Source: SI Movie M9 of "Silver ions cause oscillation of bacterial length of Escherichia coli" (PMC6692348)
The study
The authors use time-lapse microscopy to follow the shape and length of individual live Escherichia coli exposed to silver ions (Ag+), an antimicrobial, and compare them with untreated cells.

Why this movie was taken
It is a crop of one Ag+-treated bacterium, used to measure cell length over time. The strain is K-12 JW1225 (Δhns) carrying a plasmid for H-NS fused to mEos3.2; fluorescence is not used here. Ag+ was added to the growing culture at 60 µM, then cells were placed under a 1% agarose pad of growth medium also containing 60 µM Ag+, and imaged at room temperature. Single panel, phase contrast, 100X objective, autofocus on; the cell is the dark rod on a grey, noisy background. Images were acquired every 8 s in experiments of about 12 h; the time span of this file and its frame spacing are not stated, and many frames are repeats. Acquired pixels were 160 nm, but whether the file keeps that scale is not stated. The black bar at top right appears to be a scale bar of unstated length.

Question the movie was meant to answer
Does the length of this bacterium change over time in the presence of Ag+, and if so, how?

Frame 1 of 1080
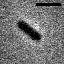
This single *E. coli* is a rod held in shape by its envelope: an inner membrane under turgor pressure, a thin peptidoglycan wall and an outer membrane. An untreated cell elongates as MreB-guided enzymes insert new wall along its sides, while protein and lipid synthesis fill and cover the added volume. FtsZ then directs a septum at midcell, so length normally rises and is halved at division.

Ag+ threatens several of these steps at once. In other work it binds protein thiols, disturbs respiratory enzymes and the proton gradient, and makes membranes leaky. Length can therefore separate possible outcomes: continued elongation would mean biosynthesis persists, a plateau would mean growth arrest, and shortening would suggest lost turgor, water or cell contents. The strain lacks native *hns* but carries an H-NS fusion on a plasmid, so its baseline growth may differ from wild type.

At this point the bacterium, already exposed to Ag+, still looks structurally intact. It is a straight rod about three to four times longer than wide, and its evenly phase-dark body indicates that it retains dense cytoplasm. It shows no clear division constriction, bulge or ghost-like fading. One frame cannot show whether it is growing or even viable.

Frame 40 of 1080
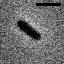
The bacterium holds its length and shape over this stretch. Both poles stay essentially where they were, and the small shifts of its outline come and go between frames without building into growth or shrinkage. No constriction forms at midcell, and the body stays evenly phase-dark, so there is no sign of gross lysis or large loss of cytoplasm. Slow leakage of ions or small metabolites could still be under way, because the dense proteins and ribosomes that give most of the contrast would remain inside.

The steady length does not yet show that Ag+ has stopped wall synthesis. *E. coli* grows slowly at room temperature, and with the frame spacing unknown, this interval may be too short for even a healthy cell to lengthen measurably. Growth arrest and slow elongation both remain possible; sudden collapse of the envelope is what these frames argue against.

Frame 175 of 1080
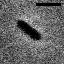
The bacterium neither divides nor clearly grows, but its dark body enlarges slightly, by about 2% in length and 4% in width. *E. coli* wall growth adds length at nearly constant width, so a gain in both directions is not what elongation looks like. It could be mild swelling, as ions and water enter across a membrane that Ag+ has made leaky. The background dims over the same frames, however, so settling focus or illumination explains it at least as well. No septum begins to pinch midcell, and the body remains phase-dark.

The lack of clear growth shifts the balance toward arrest. If the file spans the whole experiment of about 12 h, which is not stated, this stretch would be roughly an hour and a half, long enough for many untreated *E. coli* at room temperature to lengthen far more than this. Ag+ has then probably cut the energy or precursor supply for wall and protein synthesis, or blocked the enzymes themselves; length cannot say which. A lag after transfer to the pad, or slow growth of this Δhns strain, could look the same. The envelope still holds the dense cytoplasm, but that does not show that the cell is alive.

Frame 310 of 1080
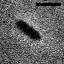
The bacterium remains arrested in length: neither pole advances beyond the flicker of the outline, midcell shows no lasting constriction, and the cytoplasm stays phase-dark. The cell looks slimmer partway through but regains its width, so this is not evidence of lasting water loss.

A simple lag after transfer to the pad is becoming harder to invoke, because elongation has still not begun. If the file covers about 12 h, more than three hours have now passed, enough for substantial growth in many untreated *E. coli* at room temperature. Ag+ inhibition of biosynthesis or energy supply is therefore the likelier cause, although a non-growing Δhns cell cannot be excluded without a control.

The steady length also argues against a large fall in turgor, which would let the stretched elastic wall recoil and shorten the cell. A recoil of only a few percent, however, would be lost in this noise.

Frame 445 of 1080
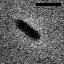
The bacterium shows no net elongation. Averaged over neighbouring frames, its dark body is about 3% shorter past mid-interval and then returns almost to its starting length. Single frames vary more, because faint, tapered tips come and go at the poles with noise or focus.

If any of this variation is real, wall growth is not its cause: newly inserted peptidoglycan adds lasting length, and this change reverses. A reversible change would instead point to elastic stretch and recoil of the envelope as water and ions cross a membrane that Ag+ might have made leaky, raising and lowering turgor. That is a guess, and measurement error is the safer reading: other single cells in this study whose length has no trend wander by as much or more.

This stretch therefore excludes sustained growth or collapse, but not small swings around a mean. The cytoplasm remains phase-dark, and no septum forms.

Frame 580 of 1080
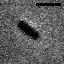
The bacterium begins to contract. It holds its length at first, then from about frame 480 it shortens steadily, and by frame 580 it has lost roughly 6–7% of its plateau length. Both poles move inward by similar amounts, so this is a true shortening and not a shift of the whole cell, and the cell does not narrow. Unlike the earlier swing, this loss accumulates. Loss of focus is unlikely to be the whole cause, because blurring would narrow the rod as well.

Two mechanisms are plausible. Ag+ could let ions leak through the inner membrane, lowering turgor so that the stretched wall recoils. Alternatively, the cytoplasm could pull back from the wall at the poles, since phase contrast mainly shows dense cytoplasm. In other work, scanning electron microscopy of dried, Ag+-treated *E. coli* shows a raised inner body lying inside a larger, flatter envelope (PMC8281304). This image cannot separate the two. Sudden osmotic water loss shrinks *E. coli* within seconds (PMC3325977). If the file covers about 12 h, this contraction has already run for about an hour, which fits slow failure of ion pumping or slowly growing leaks better. The still phase-dark body argues against lysis, and no septum forms, so division does not explain the shorter length.

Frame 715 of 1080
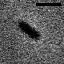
The contraction continues, then slows. The bacterium loses another 4–5% of its length, most of it before about frame 640, as both poles keep moving inward while its width stays the same. It is now about 11% shorter than on its earlier plateau.

The size of the loss says something about the mechanism. In untreated *E. coli*, walls under turgor are about 9.6% longer than after turgor is removed by osmotic shock (PMC8418109), so elastic recoil after near-complete loss of turgor could account for about this much shortening. The slowing would then mean that the wall is approaching its unstretched length. A cytoplasm retreating from the poles would look similar, and the halo around the cell is also weakening. That could mean the cell is losing material and bending light less, or that focus is drifting.

The body stays phase-dark, so gross lysis has not occurred, and no septum forms. The frayed tips late in the interval vary between frames and probably reflect noise or focus. Continued absence of growth fits a lasting block of biosynthesis, but does not distinguish a dormant cell from a dead one.

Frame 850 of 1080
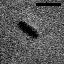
The bacterium keeps shortening, but now very slowly: it loses about 2% of its length over the interval, mostly because one pole draws inward while the other stays put. Its width does not change and no growth resumes. The total loss is about 12% of the plateau length. That is slightly more than the recoil expected from lost turgor alone, if this strain's wall is as stretchy as in other work. Some retreat of cytoplasm from a pole, or a slow loss of cell contents, may therefore contribute. This is a guess.

The intact rod also says something about the kind of arrest. When β-lactams block wall synthesis in growing *E. coli*, hydrolases keep cutting the peptidoglycan, and the cell often bulges and lyses. Here there is no lasting bulge, septum or loss of the phase-dark body. Ag+ has therefore probably stopped growth more broadly, perhaps by cutting energy supply or inactivating many enzymes, so that wall synthesis and cutting both subside. A fall in turgor could also prevent bulging, and length cannot report either directly.

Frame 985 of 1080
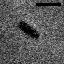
The bacterium finishes most of its contraction. Its length falls by about another 2%, nearly all before frame 890, and then stays level for the rest of the interval. Both poles end slightly closer together, so the cell has not simply shifted. No lasting constriction or bulge forms, and the phase-dark body still argues against gross lysis. Levelling off suggests that whatever drove the shortening is nearly spent, as when a wall has recoiled to its unstretched length or a leaking cell has come to equilibrium with the pad.

The lack of late regrowth adds something about recovery. *E. coli* can export Ag+ through the CusCFBA efflux system, and medium components such as chloride and thiols can bind the ion and reduce its activity. In other work, cultures in about 6.5 µM silver nitrate sometimes resumed growth after lags of 9 or 17 h, and cells stopped by 8.5 µM could still form colonies once washed (PMC4699211). At the higher dose here, no lasting elongation is visible. Probably Ag+ continues to act from the pad, or the damage to enzymes and membrane is already beyond repair. Efflux itself depends on the proton gradient, which Ag+ may have collapsed, but this movie measures neither.

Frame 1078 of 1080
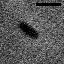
The bacterium ends the file arrested and shortened. Over these last frames its length holds within about 1%, with no late elongation, septum or lysis; the stubbier look of the final frame is within the flicker. Compared with the long plateau before about frame 480, however, it is about 15% shorter at almost the same width. The body is still phase-dark, so much dense material remains inside.

The movie therefore shows three phases: no growth, then a contraction that is fastest between about frames 480 and 640, then a slow approach to a shorter, stable length. Dividing *E. coli* roughly double in length between divisions, so even modest growth would have stood out. Arrest with an intact rod fits a broad block of energy supply or biosynthesis, probably through Ag+ binding many proteins. The contraction probably follows as the membrane can no longer hold ions and turgor falls, with some cytoplasm perhaps withdrawing from the poles. Without an untreated Δhns control the cause is inferred, and viability would need a test of regrowth without Ag+.

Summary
A growing *E. coli* lengthens by inserting new peptidoglycan along its sides while turgor keeps the elastic wall stretched, then divides at midcell. Ag+ can stop this by binding enzymes, draining energy supply and making the inner membrane leaky. This bacterium never clearly grew and never divided. It held its length within about 3% until about frame 480, then contracted: by about 10% up to frame 640, by another 4% or so up to about frame 890, and hardly at all after that. If the file spans 12 h, which is not stated, those frames fall near 5, 7 and 10 h.

Both poles moved inward, so shifting of the whole cell cannot explain the change. The width, after an early 5–8% increase that may be focus or illumination settling, stayed almost constant during the contraction. The body kept its rod shape and stayed phase-dark. Growth arrest followed hours later by contraction, probably from falling turgor and perhaps cytoplasm retreating from the poles, fits best.

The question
Yes, the length changes: this bacterium shortens in Ag+ by about 15% from its plateau and does not elongate. On the plateau it is longer than the scale bar; by frame 580 it is about as long as the bar, and at the end clearly shorter. If the file keeps 160 nm pixels, it goes from about 4.4 to 3.7 µm. The decline is seen with several ways of finding the cell's edge. Blurring large enough to shorten the outline should also narrow it, and no comparable narrowing occurs. Another cell in this study (M8) contracts by nearly 20%, while three others (M4, M6, M7) show no sustained shortening; their treatments are not stated here. The movie answers clearly that the cell stops growing and shortens, and how fast, but not by what mechanism. One cell without an untreated control cannot show that Ag+ is the cause.

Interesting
1. The cell shortens with little narrowing, and by more than lost turgor may explain. In untreated *E. coli*, walls under turgor are about 9.6% longer than after it is removed (PMC8418109). Recoil could supply most of the 15%, with retreat of the cytoplasm supplying the rest; scanning electron micrographs of Ag+-treated *E. coli* show a raised inner body inside a larger envelope (PMC8281304). Confidence is high for the shortening and low for the mechanism. Labelling the wall, inner membrane and cytoplasm separately would show which of them shortens.

2. The contraction starts late and then runs fast, slow and flat. Sudden osmotic water loss takes seconds (PMC3325977), so a membrane or ion pump that fails only after long exposure is more likely. Confidence is high for the timing in frames and moderate for the explanation. Membrane-potential and turgor reporters would show whether a sharp failure precedes the onset.

3. The bright halo around the cell fades through the second half, most quickly during the contraction; in M8 a fading halo also goes with shortening. Leakage could be lowering the cell's dry mass, whereas loss of water alone should make the cytoplasm denser. The body is displayed nearly at full black, so its density cannot be read here, and focus drift could also weaken the halo. Confidence is low. Quantitative phase imaging of dry mass, with a fixed cell or bead as a focus reference, would decide.

